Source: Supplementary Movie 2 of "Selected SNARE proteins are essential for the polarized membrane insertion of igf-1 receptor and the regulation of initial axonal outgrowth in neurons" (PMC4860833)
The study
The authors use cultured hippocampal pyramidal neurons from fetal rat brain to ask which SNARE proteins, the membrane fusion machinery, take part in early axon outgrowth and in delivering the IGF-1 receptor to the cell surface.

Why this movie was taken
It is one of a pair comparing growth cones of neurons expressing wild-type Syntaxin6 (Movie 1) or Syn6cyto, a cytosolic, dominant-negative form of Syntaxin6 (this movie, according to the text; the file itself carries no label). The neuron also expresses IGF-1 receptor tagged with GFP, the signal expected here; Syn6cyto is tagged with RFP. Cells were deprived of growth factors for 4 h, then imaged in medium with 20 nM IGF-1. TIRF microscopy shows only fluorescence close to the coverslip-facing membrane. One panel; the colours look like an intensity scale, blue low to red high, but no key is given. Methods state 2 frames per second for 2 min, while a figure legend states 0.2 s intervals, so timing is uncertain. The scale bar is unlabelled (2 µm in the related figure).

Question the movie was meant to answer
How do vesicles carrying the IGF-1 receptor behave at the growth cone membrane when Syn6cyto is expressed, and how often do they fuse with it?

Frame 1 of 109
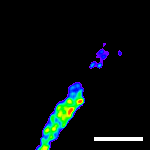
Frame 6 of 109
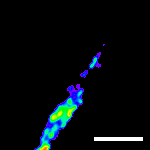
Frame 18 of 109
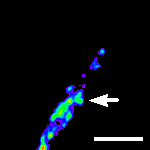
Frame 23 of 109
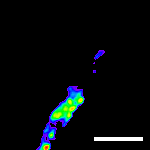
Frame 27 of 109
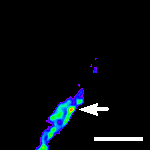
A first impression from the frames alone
A receptor-poor hole keeps its position and is sometimes ringed by receptor. The same small area is dimmer than its surroundings in frames 1, 4, 6, 16, 27 and 28. It is dark or nearly dark at 18, 19, 38, 39 and 70, and receptor forms a loop around it at 38-39 and 70. The notes treat each gap separately. If the bar is 2 µm, its centre stays within roughly 0.1 µm in many of these frames, and receptor strands cross or border it only occasionally (around 84-90). Random gaps between moving vesicles should not recur in one place. Possible causes are an organelle that excludes carriers (a mitochondrion or vacuole), membrane arched away from the coverslip, or the lumen of a large endosome with receptor on its rim. The hole could also act as a gate that carriers from the neck must pass around.

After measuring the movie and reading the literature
Dark gap between fixed receptor spots, growth cone
In one filmed growth cone a small dark gap stays in one place for about the first half of the movie because the bright receptor spots around it also stay in place; a similar gap exists in the one other movie, and nothing shows that the gap is an object or a gate for vesicles.

The first reader saw a small receptor-poor hole near the base of this growth cone that stays put and is at times ringed by receptor, and suggested an organelle, arched membrane, an endosome or a gate. The movie has one fluorescence channel, so the cause cannot be tested; what can be tested is whether the hole needs a cause of its own.

The stationary part is right for the first half. After inverting the colour scale, the time average has its deepest enclosed minimum at pixel 59,122. It is enclosed in 9 of 10 five-frame averages in frames 1-50, but 2 of 11 later, and in only 24 of 109 single frames. Its centre varies by under a pixel, about 0.03 µm if the bar is 2 µm. It is present in frames 1-15 above the display cut-off, so it is not purely a threshold effect.

The reader argued that gaps between moving vesicles should not recur in one place. But the bright spots recur in place too: mean maps of the two halves correlate at 0.83, and the hole lies among recurring sites. Placing the same number of sites at random in the outline produced spot-free interior gaps in every simulation, about 3 to 4 each, against 4 observed in each movie. This movie has a second enclosed minimum, and the wild-type Syntaxin6 movie has one just as empty. So in these two cells it is not special to one place or to Syn6cyto.

The ring adds little. Closed loops occur in 13 of 109 frames, within chance, although large loops (8 vs 5.5) sit at the upper end. One side of the rim fades from 66 to 2 units, leaving an open notch. Of 22 tracks passing within 10 px, none moved a net 8 px, so no detour was seen, but fast carriers would be missed. Signal occasionally crosses the site.

Evidence against my reading: from frame 16 the hole is darker than a dense fixed-source model predicts (10.1 vs 15.3), and the model is too shallow when sources are kept 5 px away. The display cut-off may explain the first, unproven. Jittering short tracks independently does not reproduce the Movie 1 gap (0 of 200), which shows persistent sites, not an excluding body.

The paper counts fusions and, in the passages read, does not mention the gap; its Figure 6 shows the same patchiness. Persistent receptor sites are known in older neurons (PMC4217495). What is left is a minor new example: fixed spots, hence fixed gaps, in two early growth cones.

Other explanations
1. Membrane arched off the coverslip or uneven contact (about 15%; could also fix the spots). For: stationary, TIRF is depth-dependent, core darker than the source model from frame 16. Against: chance arrangement suffices. Not testable here. 
2. Organelle (mitochondrion, vacuole) excluding carriers (about 5%). For: 1 of 1006 spot centres within 3 px. Against: same emptiness in other gaps and in Movie 1; one side of the rim fades; signal sometimes crosses. Not testable here. 
3. Large endosome with receptor on its rim (about 2%). Against: rings in 13 of 109 frames, within chance, though large rings are at the upper end. 
4. Gate that carriers detour around (<1%). Of 22 tracks of at least 3 frames coming within 10 px, 0 moved a net 8 px or more, median 2 px. Linking was limited to 4 px per frame, so fast carriers would be missed. 
5. Pure threshold or compression artefact (about 2%). Against: resolved dip in frames 1-15 above cut-off.

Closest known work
Nearest, PMC4217495 (passages opened): in cultured neurons under TIRF, receptors can stay clustered at the insertion site, with repeat events at the same place. Same: persistent receptor sites. Differs: other receptors, only after 10 days in vitro, fusion identified with pH-sensitive tags, no dark gap. Left as new: only that IGF-1 receptor spots and the gaps between them keep position in two early growth cones; not shown to be fusion sites. PMC3817099 (passages opened): TC10 vesicles move in and out in central domains; no stationary gap. PMC1876815 (passages opened): whether the TIRF footprint represents the cell; bears only on the adhesion rival. PMC11617994 (abstract opening only): Exo70 dynamics in growth cones. No paper on a fixed receptor-poor hole was found in seven searches.

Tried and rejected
14-source fixed-Gaussian model: no enclosed minimum; it lacked the strand on one side; replaced by the dense grid, which reproduces it if sources may come within 3 px but is too shallow at 5 px. 8-sector ring shuffle (null 22.7) shuffled the core too; replaced by a check, which still cuts the core at quadrant borders. Rigid jitter of whole sites (p = 1.0 and 0.98) was lenient; replaced by random placement with minimum spacing, which still lets sites cluster more than real ones and ignores elongated strands. The single most empty interior disc by count in this movie was at 74,103, not this site. Movie 1 is a count of similar gaps, not a matched control.

